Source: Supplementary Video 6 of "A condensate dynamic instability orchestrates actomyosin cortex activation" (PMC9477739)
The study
The authors film oocytes during meiotic maturation, when the cell forms its first active actomyosin cortex, and measure F-actin and the actin-nucleation promoter WSP-1 (worm N-WASP) in small cortical assemblies they call cortical condensates. They use RNAi to test what controls these.

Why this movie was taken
It is the moderate case in a series of graded RNAi against ARX-2, the worm ARP2 subunit of the ARP2/3 complex, which nucleates branched actin. The oocyte had 19 h of RNAi feeding; control and more strongly depleted oocytes are in other movies. Single panel: magenta is LifeAct::mKate (F-actin), green is endogenously tagged WSP-1::GFP; overlap looks white or yellowish. The paper images isolated oocytes near the membrane by TIRF under HILO conditions; the caption does not restate this here. The printed clock (min:s) runs from 00:00 to 02:09 over 130 frames, about 1 s apart; time zero is not defined. Scale bar 10 µm.

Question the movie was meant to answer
When ARX-2 is moderately depleted, how do WSP-1 and F-actin appear and change over time at the oocyte cortex?

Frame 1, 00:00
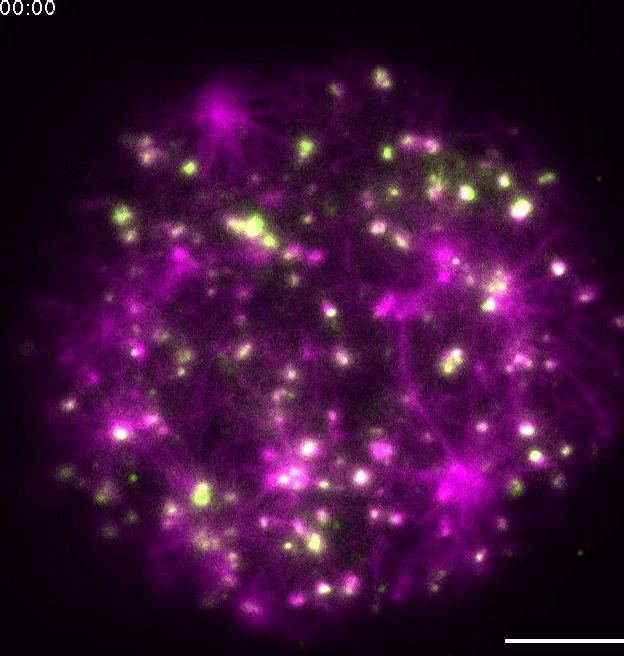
The oocyte is building its first active actomyosin cortex, and at this moment its surface carries roughly 140 separate WSP-1/F-actin assemblies rather than one even actin sheet. From other work, WSP-1 at the membrane activates ARP2/3, which nucleates branches on existing filaments. In unperturbed oocytes the resulting condensates are short-lived: WSP-1 and actin accumulate together, then branched actin growth is thought to drive WSP-1 loss, and the actin follows. Reducing ARX-2 should weaken this feedback, testing whether WSP-1 then builds up further or stays longer.

Most puncta, roughly a micrometre across, still contain both proteins, probably through residual ARP2/3. In the paper's control movie the overlap is about as tight but condensates are about 2.5 times denser; strong ARX-2 depletion instead gives large, irregular WSP-1 patches. Composition here varies widely: some are WSP-1-rich, including a few enlarged or clustered ones, others balanced or actin-dominated. This could reflect different stages of unsynchronised life cycles or uneven loss of ARP2/3; one frame cannot separate these.

The oocyte also holds larger F-actin foci with little WSP-1, some sending out long, straight fibres. They are probably bundles of unbranched filaments, perhaps formin-made. Similar foci in the paper's myosin movie carry non-muscle myosin NMY-2.

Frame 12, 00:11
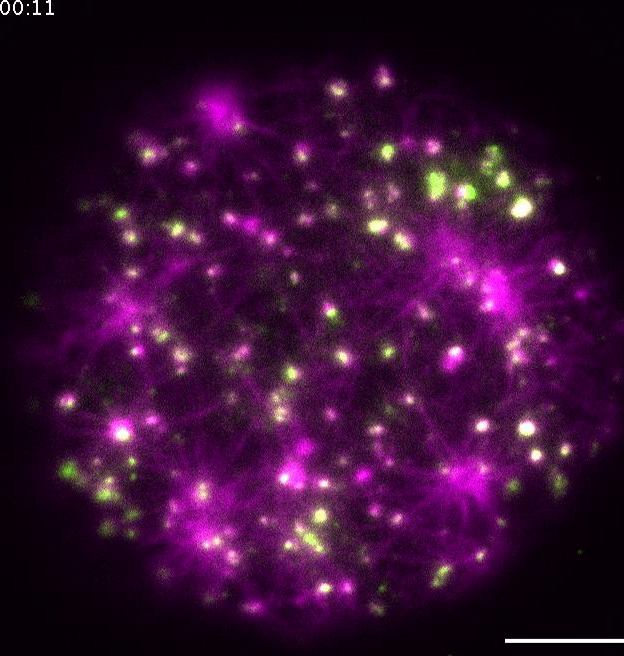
Individual condensates are running through their cycle, most visibly in the expected order: WSP-1 leaves first and F-actin outlasts it. Within about 6 s the large WSP-1-rich cluster loses nearly all its WSP-1 and breaks up into actin-dominated spots, while its actin rises several-fold above its surroundings. A big central condensate also shifts from WSP-1-rich through mixed to mostly actin. This supports unsynchronised life cycles as one source of the mixed compositions noted earlier. The actin gain as WSP-1 falls suggests that residual ARP2/3 still makes enough branched actin to drive WSP-1 off.

Meanwhile new assemblies start WSP-1-first: one emerges near the centre within about 5 s and grows, and neighbouring WSP-1 puncta strengthen in one peripheral patch. A pair near that patch goes the other way, from balanced to WSP-1-richer. Timing is uneven, since several bright mixed condensates barely change, perhaps because their WSP-1 removal is slow.

The WSP-1-poor actin also reorganises. A central bundle and its long fibre fade while radiating foci strengthen elsewhere, so this network turns over too, through assembly, disassembly or filament transport.

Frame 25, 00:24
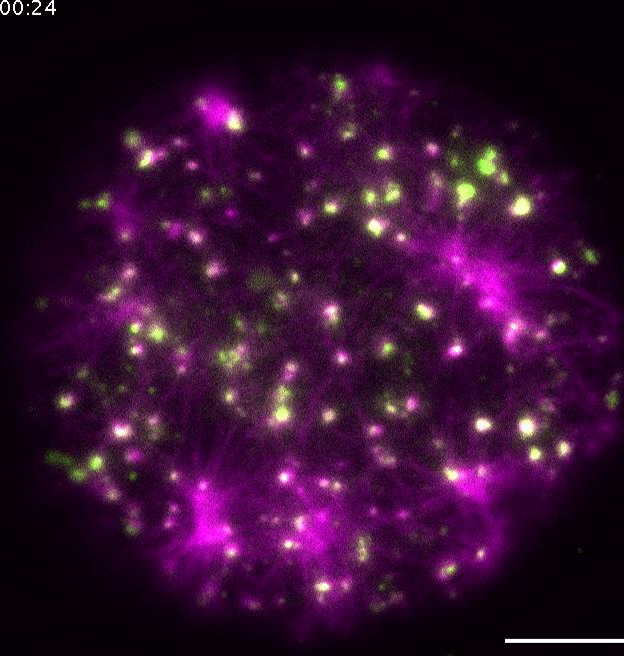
The condensates keep cycling, but at this moderate ARP2 level their path is not uniform. Several follow the expected order. A large WSP-1-rich condensate in the upper patch loses nearly all its WSP-1 within about 10 s, leaving faint actin, and two near the centre become actin-dominated.

Others run the opposite way: a central actin-leaning spot, and a pair near the upper patch, gain WSP-1 over the same seconds. Weakened branching may let WSP-1 return before actin-driven loss takes hold, though new condensates forming on old remnants would look similar. One central WSP-1-rich condensate peaks near 00:17, then dims without its actin rising, so WSP-1 loss need not come with an actin-rich stage.

Several bright mixed condensates persist throughout, one becoming richer in WSP-1, which fits slow WSP-1 removal. The WSP-1-poor foci also remodel: one compacts at the lower edge while another fades on the opposite side.

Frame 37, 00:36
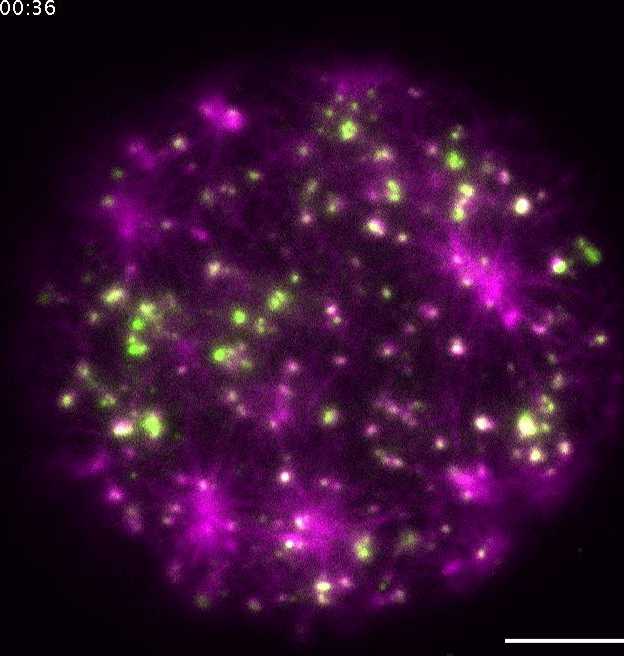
WSP-1 is being redistributed between patches of the cortex: mature assemblies lose it while neighbours build it up. In the upper patch, the large WSP-1-rich condensate holds its WSP-1 until about 00:30, then sheds most of it within about 4 s, while a faint neighbour brightens. Its focal actin is already fading at 00:29–00:31, and none accumulates as WSP-1 falls. That does not fit a burst of local actin driving the loss, though WSP-1 this bright is at the display ceiling, so its first decline may be hidden. A central condensate follows the expected order instead, turning actin-dominated by about 00:30–00:34.

On the opposite side, several condensates become strongly WSP-1-rich together, including one that started faint and mixed. A shared local cue at the membrane is possible, as is chance. CDC-42 is an obvious candidate, but condensates in this oocyte are reported to form without CDC-42 or NCK-1 (PMC11648614).

Some enlarged condensates are uneven inside: one near the top has a WSP-1 rim around a dimmer centre, and another stretches into WSP-1-rich ends with actin between, perhaps several small condensates packed together. Several bright mixed condensates still persist.

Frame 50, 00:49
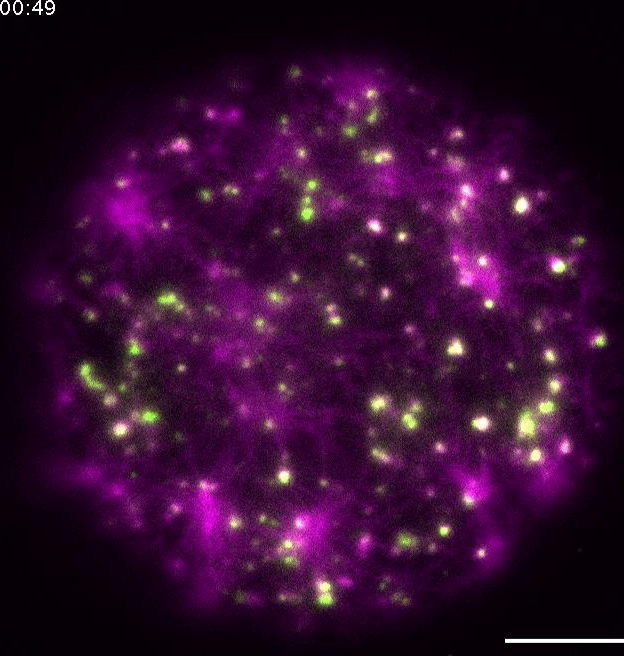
The cortex passes WSP-1 activity on again: the patch that became WSP-1-rich together now loses it, while other sites build up. In that patch one condensate fades by about 00:42, whereas its neighbour stays bright until about 00:47 and is dropping sharply at 00:49, so these two do not end together. Diffuse F-actin rises between them as WSP-1 falls, perhaps filaments spreading from the condensates, although a separate actin network could also be moving in.

The condensate with the rim near the top first fills its dim centre within about 2 s and stays bright to about 00:45. Its focal actin fades during that time, and its WSP-1 then falls over about 7 s, so here actin leaves before WSP-1.

The central condensate that turned actin-dominated early has recharged in place: its WSP-1 climbs back by about 00:46–00:49 on top of actin that never left. Faint, actin-leaning spots nearby gain WSP-1 too. Re-recruitment onto existing actin therefore happens in this oocyte. Several mixed condensates still persist, and the largest radiating actin focus shrinks.

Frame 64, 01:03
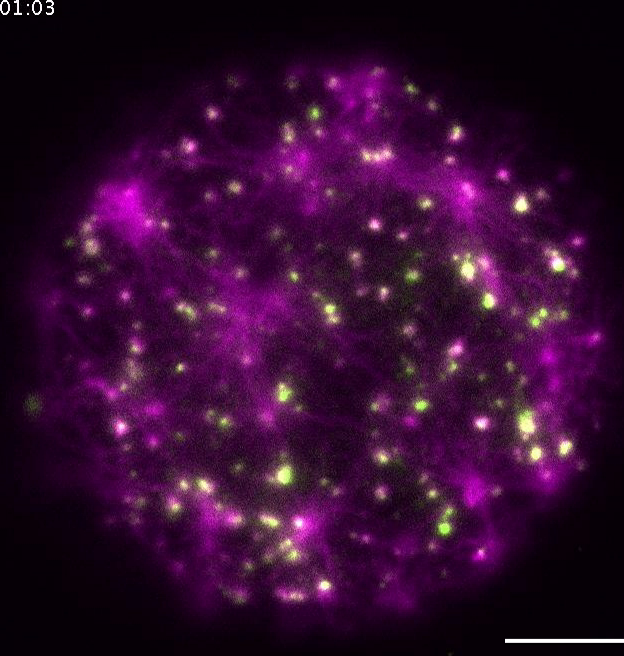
The condensates now show both WSP-1-poor endings side by side. In the upper patch, a WSP-1-rich pair falls from about 00:50 and is almost gone by 00:56. At its brighter member the focal actin had already faded by 00:49, and only diffuse actin appears there later. Near the centre, the bright mixed condensate that had recharged instead becomes actin-rich again within about 5 s and keeps its actin to 01:03. One site has thus gone through the expected order twice, so mixed condensates can recharge and discharge rather than simply being stuck, and residual ARP2/3 probably still supports WSP-1 removal.

Build-up also takes two routes. A WSP-1 spot emerges around 00:59 where little was visible, consistent with new assembly, while an actin-leaning spot inside a radiating actin focus becomes strongly WSP-1-rich, mostly after 00:59. That supports WSP-1 re-recruitment, although a new condensate beside the old actin could look similar.

As several WSP-1-rich condensates fade at the periphery, diffuse actin again appears among them; released or newly assembled filaments are both possible. The largest mixed condensate still persists.

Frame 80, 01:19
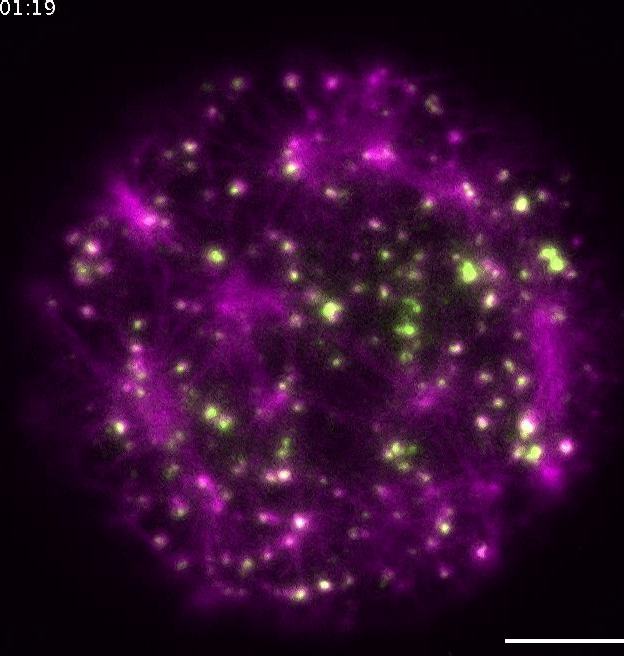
A neighbourhood of condensates moves into its actin-rich phase nearly together, the clearest run of the expected order so far. Several mixed or WSP-1-rich condensates in the lower part of the cortex turn actin-dominated, some by 01:11 and others by 01:14–01:19. The large WSP-1-rich one just above shifts more gradually, keeping bright actin. Residual ARP2/3 probably still drives WSP-1 off here, with local differences in branching setting the pace.

WSP-1 recruitment restarts beside these endings: small WSP-1 spots appear next to that fading condensate around 01:16, suggesting any refractory state is very local. Near the centre, a close pair becomes one large WSP-1-rich condensate by 01:14, through fusion or unequal growth. A neighbouring patch gains WSP-1 with little visible actin, consistent with recruitment running ahead of branching.

Where a peripheral WSP-1 group fades, actin consolidates into a fibrous band, perhaps by bundling or myosin-driven gathering, though myosin is not imaged.

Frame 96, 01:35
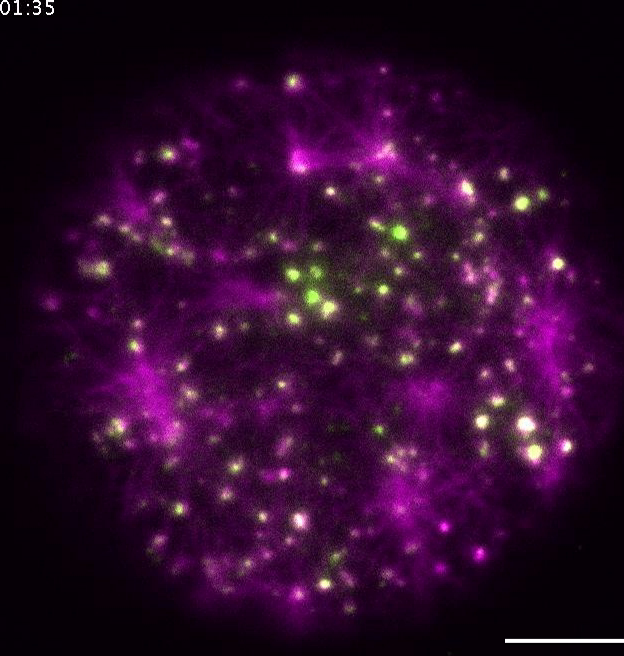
WSP-1 recruitment advances in the central cortex while condensates around it finish. Beside the large mixed condensate, neighbours build up from about 01:24 into a WSP-1-rich cluster, and another WSP-1-rich condensate strengthens nearby by 01:32. In two cluster members WSP-1 rises strongly over about 10 s while their moderate actin stays flat; the nearby condensate gains some of both. Recruitment therefore can outrun actin growth here, as weakened branching would predict.

Both endings recur. One WSP-1-rich condensate loses most WSP-1 by about 01:24 and stays actin-dominated to 01:35, though what it shows is retained actin rather than a clear gain. A close pair instead gains WSP-1 until about 01:24, then fades over roughly 8 s without a bright actin stage.

A WSP-1-channel spot without visible actin sharpens from a blur at 01:22, drifts, blurs again by 01:30 and disappears. Its movement suggests an internal vesicle or granule crossing the focal plane, so actin-free signal alone need not mark a condensate.

Near the top, an actin focus with radiating fibres brightens where a condensate loses WSP-1, perhaps inheriting its filaments, though independent bundling is possible.

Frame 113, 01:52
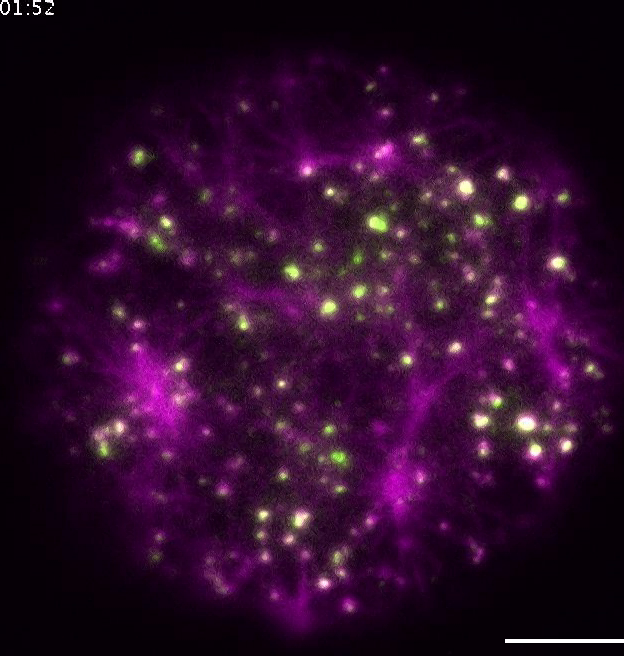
The cluster that built up in the central cortex now breaks up in two steps. Between 01:37 and 01:42 two members lose WSP-1 almost together: one vanishes with little actin left, while the other keeps its actin and becomes actin-dominated. A third keeps its WSP-1 until about 01:47, then loses nearly all of it by 01:52. Its focal actin fades first, between about 01:41 and 01:46, so this one runs in the reverse order and local actin growth is unlikely to have removed its WSP-1. Its immediate neighbour and the large mixed condensate persist. Neighbours therefore differ both in timing and in which protein leaves first, perhaps because branching strength varies between condensates.

The full order is clear at the periphery. A condensate at the top turns actin-dominated by 01:41, then its actin fades, and a WSP-1-rich one on the left leaves only actin by 01:52, as residual ARP2/3 feedback predicts.

Elsewhere, a condensate below centre emerges WSP-1-first, peaking near 01:46 with little actin. One radiating actin focus brightens as a fibrous band forms between it and a neighbouring actin patch, perhaps through filament bundling or contraction.

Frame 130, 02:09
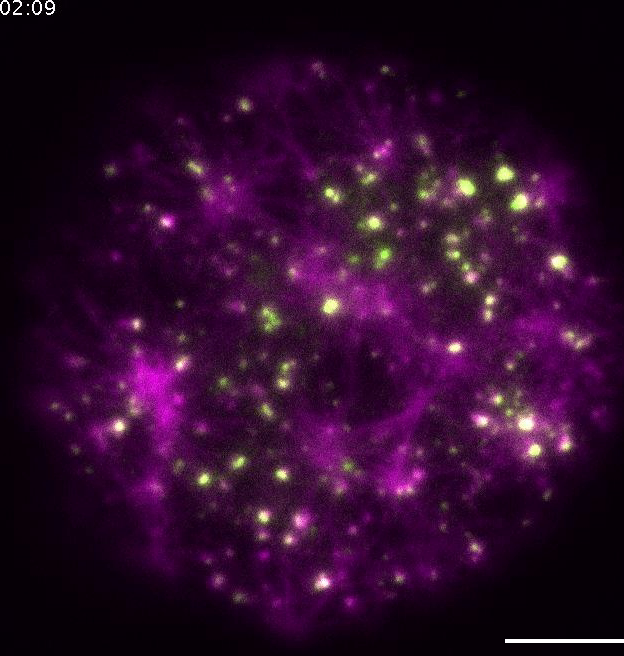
The cortex reaches the end of the recording still cycling, so under moderate ARP2 depletion the actin feedback still works in many condensates but not in all. On the left, a mixed condensate becomes strongly actin-rich by about 02:03–02:06, its actin nearly doubling above its surroundings as WSP-1 falls, the expected order. Near the centre, a WSP-1 spot instead grows with little visible actin until about 02:03, then nearly vanishes by 02:09. The WSP-1-first condensate below centre also blurs and fades by about 02:00 without a bright actin stage, so another removal route, perhaps loss of upstream activation, may contribute.

New WSP-1-rich condensates form in the lower left and, from about 02:00, as a lobed cluster left of centre. An actin-leaning one at the upper right becomes WSP-1-rich in place by about 01:56 while its actin stays steady, again supporting re-recruitment. Several mixed condensates, including the large one, outlast the movie, so their fate is unknown.

The WSP-1-poor network remodels independently: the upper fibrous band dissolves, a fibre-bearing focus forms nearby, and diffuse actin spreads centrally, perhaps through filament redistribution or new assembly.

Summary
The oocyte builds its first cortex from condensates in which WSP-1 activates ARP2/3. From other work, the branched actin then drives WSP-1 off and later disappears itself. With ARX-2 moderately depleted, this cycle still runs, but its start is disordered and many condensates last too long. At 00:00 condensates range from WSP-1-rich to actin-rich, mostly containing both proteins. By 00:11 several have lost WSP-1 before actin, and a neighbourhood does so nearly together at 01:11–01:19. A few WSP-1-rich ones end the other way: their focal actin fades first and WSP-1 then drops with no actin burst (00:29–00:35, 00:41–00:51, 00:45–00:56, 01:41–01:52). Actin-leaning sites regain WSP-1, and one central site discharges, recharges and discharges again (00:00–01:03). Several mixed condensates persist throughout, new ones keep forming, and cycling continues at 02:09. Residual ARP2/3 probably sustains the feedback, with strength varying between condensates. Separately, WSP-1-poor actin foci with long fibres, probably unbranched bundles, assemble, shift and dissolve.

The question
How each condensate ends is still mostly normal: in about 80% of 230 tracked condensates WSP-1 falls first, against about two thirds in the control movie, and actin outlasts it by a median of about 9 s against 5–6 s. How they begin is less ordered: WSP-1 rises at least 2 s before actin in about 38% and after it in about 33%, against about 53% and 17% in the control. Condensates are sparser (about 9 against 24 per 100 µm²) but longer-lasting: about 15% of those present at the start last to the end, against about 2–3% over equal windows of the control. The WSP-1 pattern resembles itself after 60 s with a correlation of 0.36 here, 0.10 in the control and 0.68 in the strongly depleted oocyte. So WSP-1 persistence rises with the degree of depletion, as expected if branched actin removes WSP-1. This rests on one oocyte per condition. Whether each condensate also holds more WSP-1 cannot be judged, because the brightest reach the display ceiling and the movies are scaled separately; the ceiling also makes some losses look more abrupt.

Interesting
First, several mixed condensates stay almost fixed in place from 00:00 to 02:09, including a group near one edge, while actin foci remodel around them. Some shift in composition as they persist, so WSP-1 arrival and loss may be balanced rather than stopped; anchoring is a guess. FRAP of WSP-1 would separate turnover from stalling.

Second, neighbours within about 2 µm lose WSP-1 together more often than chance (about 13% of pairs within 4 s, against 7% expected), as they also do in the control, whereas their gains are at most weakly coordinated. Condensates may therefore share a local ending signal, perhaps diffuse actin spreading between them, rather than a shared start. I am moderately confident; more oocytes, and actin measured between condensates, would test it. CDC-42 is a weak candidate for a shared start, since condensates are reported to form without it (PMC11648614).

Third, the few condensates whose actin fades before WSP-1 are hard to explain by actin-driven removal alone. Loss of upstream activation, or exhaustion of actin growth, could end them. Confidence is moderate, because clipped WSP-1 signal could hide an earlier decline; unsaturated imaging with ARX-2 labelled would settle the order.

Fourth, radiating WSP-1-poor foci turn over throughout. Similar foci occur in the control and carry NMY-2 in the paper's myosin movie, so they are probably contractile actomyosin rather than a product of ARX-2 loss. Whether a formin builds them is a guess that CYK-1 depletion would test.

